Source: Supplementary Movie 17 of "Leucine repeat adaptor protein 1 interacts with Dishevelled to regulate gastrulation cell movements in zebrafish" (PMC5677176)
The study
The authors mutate or overexpress Lurap1, an adaptor protein, in zebrafish embryos and ask how it relates to Dishevelled (Dvl) and JNK, two components of Wnt/PCP signalling, in the shape and movements of gastrulating cells.

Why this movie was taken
It belongs to a series comparing single cells across treatments. Labelled cells were transplanted at sphere stage into unlabelled embryos given the same treatment, and cells in the notochord were filmed live at about 90% epiboly. From the movie order, the treatment here is most likely wild-type cells overexpressing Xdsh (Xenopus Dvl2) together with a low dose of dominant-negative JNK (dnJNK), which lowers JNK activity; the exact condition is not certain. Green is membrane GFP (cell outline and protrusions); red is Histone2B-RFP (nucleus). One panel; anterior should be at the top, so mediolateral runs left to right. Frames in the study were taken every 15 or 30 s for 15 or 30 min; the interval for this movie is not given. No clock or scale bar is printed.

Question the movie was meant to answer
What shape and orientation do these cells have, and what protrusions do they make, where and in which directions, over time?

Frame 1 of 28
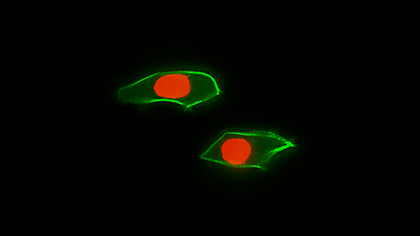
These two cells belong to the notochord, the midline rod of axial mesoderm that narrows and lengthens by convergent extension during gastrulation. In normal embryos, Wnt/PCP signalling through Dvl aligns such cells mediolaterally, and they are thought to pull between their neighbours using protrusions at their medial and lateral ends, as frog chordamesoderm cells do (PMC2223072). Too much Dvl can disturb this polarity as too little does. JNK is one of its downstream effectors, so if these cells carry Xdsh plus low-dose dnJNK, as seems likely, the movie asks whether lowering JNK activity restores polarised behaviour.

At the start, both cells are elongated, the anterior one about 2.5 times longer than wide and the posterior one little more than twice, with long axes close to mediolateral if anterior is up. Their straight edges and sharp corners suggest tension against unlabelled neighbours packed into the dark space around them. Membrane GFP shows a strong, pointed tip at the posterior cell's end farthest from its partner, with a concave margin on its posterior side, while the anterior cell's far end is blunt and faint, perhaps a thin lamella or membrane sloping out of focus. Small points also project from posterior-side corners, so protrusions may not be confined to the ends. Histone2B-RFP fills smooth, compact nuclei, consistent with interphase. One frame cannot tell active protrusions from static junction corners.

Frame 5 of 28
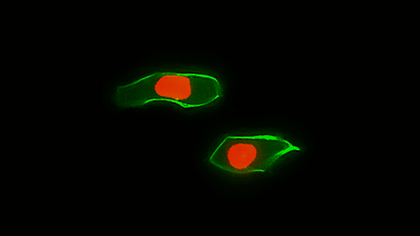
Both cells now show active protrusions, mostly at their mediolateral ends. The posterior cell's outer tip sends out a thin, filopodium-like process that is faint midway through the interval, and by the end the tip itself is a stouter, extended spike. Actin probably drives this extension. The cell body and nucleus also shift toward that tip and somewhat posteriorly, away from the nearly stationary anterior cell. The opposite end advances further than the tip, so the cell shortens slightly. Traction from the tip would fit, but tissue flow or pushing by unlabelled neighbours could also contribute.

The anterior cell keeps a broad, faint end beyond a discernible inner membrane line, which favours a thin lamella, though a sloping surface remains possible. Its opposite end briefly puts out a small, faint protrusion, so it is active at both ends. The small posterior-side points recede in both cells, suggesting short-lived protrusions there. Both cells remain elongated mediolaterally.

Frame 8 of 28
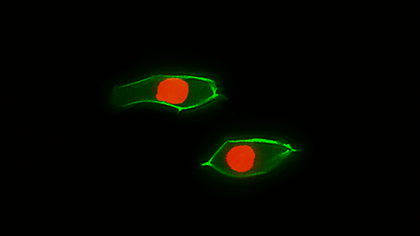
Both cells now extend protrusions from the ends facing each other, so the posterior cell becomes clearly bipolar. Its inner end was a plain corner, sharpens slightly, then quickly grows a short, strong spike, lengthening the cell. Meanwhile the stout outer spike thins to a fine process without its tip clearly pulling back. Along the posterior side of that outer end, the concave, GFP-rich margin fades and fills out, and the corner beside it flattens, so the cell turns from kite-shaped to spindle-shaped. A spreading cell body or a neighbour easing its pressure would fit; membrane tilting away from the focal plane could explain the fading. Actin is probably turning over separately at the two poles, and the cell could now grip neighbours on both sides.

The anterior cell's inner end tapers from blunt to pointed as membrane GFP concentrates there and faint, fine processes fan outward. Local actin assembly would fit, though squeezing by unlabelled neighbours could help shape the taper. Its nucleus becomes shorter and rounder, perhaps from changing pressure or slight rotation.

The small posterior-side point on this cell returns at about the same corner, so it is less transient than I suggested; it may be a recurring protrusion or membrane drawn out where neighbours meet. Most activity remains mediolateral, but not all.

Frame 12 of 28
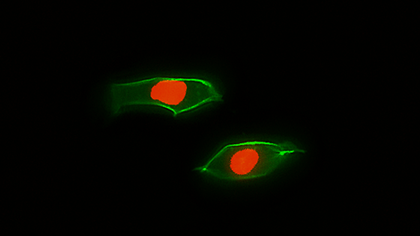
The posterior cell is now reaching further at both mediolateral poles, which lengthens it from tip to tip, but the two poles alternate in strength. Its inner spike first thickens and lengthens, then thins to a faint process without its tip pulling back. As it thins, the outer process strengthens into a long, straight rod with its base set back within the cell outline, then keeps a stout base and a fine distal thread. Actin bundles are probably building and thinning independently at each pole. A faint sheet beside the outer rod suggests a small lamella. The nucleus becomes oval and tilts, perhaps as the cell is stretched.

The anterior cell's inner tip condenses into a pointed fan, while its outer end flares toward posterior, which favours a spreading lamella. Its posterior-side corner persists and sharpens between straighter membranes, briefly bearing a small projection. That makes a tensed contact with a neighbour likelier than a purely recurring protrusion. Large protrusions remain mediolateral.

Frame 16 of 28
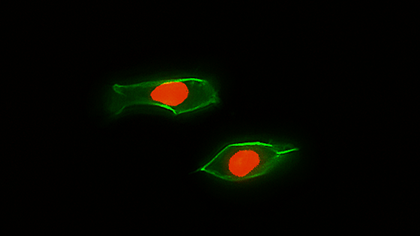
The posterior cell keeps both mediolateral poles but rapidly rebuilds its protrusions. Its inner spike thickens, then shrinks back into a sharp corner with a fine thread. Its outer rod is still strong while the inner one peaks, so strict alternation, as I suggested, looks too simple. The rod then fades to a thin, bent process, perhaps slack or poorly anchored, before a straight, strong rod reappears within one frame. Quick rebundling of actin or renewed tension could explain this, as could a process moving back into focus. The faint lamella beside it persists.

The anterior cell's inner point retracts slightly into a blunt, ragged front with tiny projections. Its outer end becomes fishtail-shaped, with membrane folding at the anterior corner and flaring at the posterior one; a lamella spreading between two anchored corners would fit. The posterior-side corner sends out a short projection, then loses it, so it is probably both a neighbour contact and a recurrent protrusion site. Both cells stay mediolaterally elongated, with no clear net extension.

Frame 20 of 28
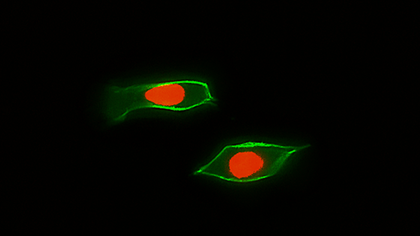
The posterior cell now pushes its body into the outer protrusion, turning a rod-tipped end into a broad, tapered one. Within about one frame, its anterior membrane comes to run almost straight to the tip, and the lamella beside the rod is replaced by cell body. The rod's base now merges with the posterior edge, so the rod was probably one margin of an advancing sheet. A fine process then extends beyond the tip, while the inner thread becomes a short spike, leaving the cell about 14% longer from tip to tip, and its body, without the fine processes, about 8% longer. Its anterior membrane thickens and frays beside the nucleus, perhaps folding or making tiny protrusions against a neighbour, so membrane activity is not confined to the poles.

The anterior cell's inner front retracts slightly into a straight, strong edge with small processes at one corner, as its nucleus moves outward. Its faint outer end fans still wider toward posterior, which again fits a spreading lamella or a sloping surface. Its posterior-side corner rounds away after a last small projection, so any tensed contact there was temporary. Its outer anterior fold enlarges briefly, then fades, perhaps by unfolding or leaving focus.

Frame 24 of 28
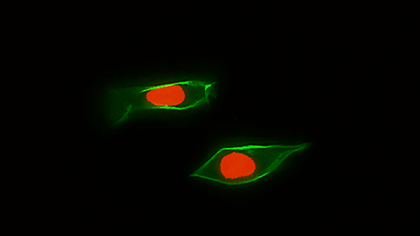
The posterior cell consolidates its outer protrusion into the cell body while keeping its opposite pole extended. The fine outer process thickens and the two margins now converge almost at its tip, absorbing the rod's last distinct base. The inner spike thins to a fine thread, then a sharp corner reaching slightly further inward. The nucleus shifts inward and slightly posteriorly while the outer tip nearly holds. The cell body therefore lengthens by roughly 5–10%, although tip-to-tip length hardly changes because the fine processes are being replaced by cell body. Anchorage at the outer tip with traction inward would fit, though tissue flow could carry the nucleus, and the earlier outward advance was not sustained migration. The frayed anterior membrane smooths into a strong, straight line, probably as folds are pulled taut or small protrusions retract.

The anterior cell remodels its inner front: its edge buckles, the posterior-corner processes dwindle, and a short process emerges at the anterior corner beside a faint sheet. Its outer anterior fold returns as a curl, then fades again, so its earlier fading was not a lasting loss; movement through focus could contribute. Both cells remain mediolaterally elongated.

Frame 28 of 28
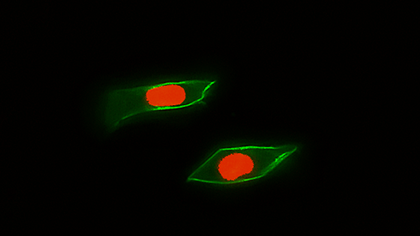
The posterior cell now withdraws its outer pole while its inner corner holds slightly further inward, so it shortens by about 5%. The fine outer process goes first, and the tip retreats over about three frames before stopping. Detachment followed by actomyosin contraction would fit, so the anchorage I suggested at that tip was temporary. Along the posterior-outer margin, membrane GFP was already a broad band, probably a sloping surface, and it now shows doubled, stronger lines, perhaps folds left as the protrusion collapses. The nucleus becomes indented on its posterior side, perhaps under pressure from the cortex or a neighbour.

The anterior cell quickly smooths its ragged outer posterior membrane into one continuous curve, then sharpens its inner front. The process at the anterior corner becomes a pointed tip and the blunt edge turns oblique, while the posterior corner rounds, keeping a small projection. Both cells end mediolaterally elongated, with their main protrusions still at the poles but repeatedly rebuilt. Neither has migrated steadily, but the posterior cell's advances and retreats leave it about 17% longer than at the start.

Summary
Notochord cells lengthen the embryonic axis by intercalating mediolaterally, a process thought to depend on traction from protrusions at their two ends (shown in frog chordamesoderm, PMC2223072). Here both cells stay elongated close to mediolateral, if anterior is up, while constantly rebuilding those protrusions. The frame interval is unknown, so times are frame numbers.

The posterior cell starts with a strong outer tip and a concave posterior-outer margin. By frame 8 it has filled out into a spindle and added an inner spike, and it then builds and thins the two poles independently. Its outer rod is strong at frame 16. By frame 20 the cell body has filled that end and a fine process reaches beyond it. The outer pole then withdraws by frame 28, costing about 5% of the length. Despite this retreat, the cell ends about 17% longer than at frame 1.

The anterior cell keeps a broad, faint outer end, probably a lamella, that more than doubles in width by about frame 20 and then holds. Its inner front changes from pointed (frame 12) to blunt and ragged (frame 16), then to a straight edge (frame 20), and finally to an oblique edge with an anterior tip (frame 28). Actin turnover and actomyosin contraction probably drive this remodelling, but neither is labelled.

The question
The movie answers this partly. It describes these two cells clearly: both are spindle-like or elongated, near-mediolateral and bipolar, with their largest protrusions at the ends. Spikes and fine processes dominate in the posterior cell (frames 8, 16 and 20), whereas the anterior cell has a probable lamella at its outer end and small, changing processes at its inner end (frames 8–28). Smaller activity elsewhere includes the anterior cell's posterior-side corner (frames 1–19) and the posterior cell's frayed anterior membrane (frame 20). Polarity is therefore strong but not exclusive. The study's companion movies give a rough scale: its single wild-type notochord cell (Supplementary Movie 7) is 2.2 to 2.8 times longer than wide, by a fitted ellipse, and bipolar, while its Xdsh cell (Movie 10) is only 1.5 to 1.8 times longer and protrudes all round. On the same measure these cells run from about 2 to 3.5, so they resemble the wild-type cell. With so few cells and an uncertain treatment, that fits restored polarity but cannot show that lowering JNK activity caused it.

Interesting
Both long axes tilt the same way by roughly 6–9° between frames 1 and 28, but at different times: the posterior cell by about frame 10, as its inner spike grows, and the anterior cell after about frame 16, as its outer end flares and its inner tip moves to the other corner. The line joining the two nuclei shows no lasting turn, and the anterior nucleus does not tilt. Each cell probably reshapes its own ends, so embryo rotation or one shared shear is unlikely. I am fairly sure of the timing but not of the cause. Tracking neighbours and the notochord boundaries would test this.

The posterior cell's outer rod is incorporated into its advancing end (frames 16–20). A bundled protrusion may form the margin of a lamella that the body then fills. I am moderately sure, because focus could contribute. Fast z-stacks with an F-actin reporter would test it.

Both nuclei change shape. The anterior one is rounder at frame 8 and longer by frame 20, while the posterior one becomes oval and later indented. Forces from the cortex or neighbours may reach the nucleus. I am sure of the outlines but unsure of the cause, since rotation could mimic deformation. Three-dimensional imaging with a myosin reporter, plus laser cuts of nearby junctions, would distinguish these.

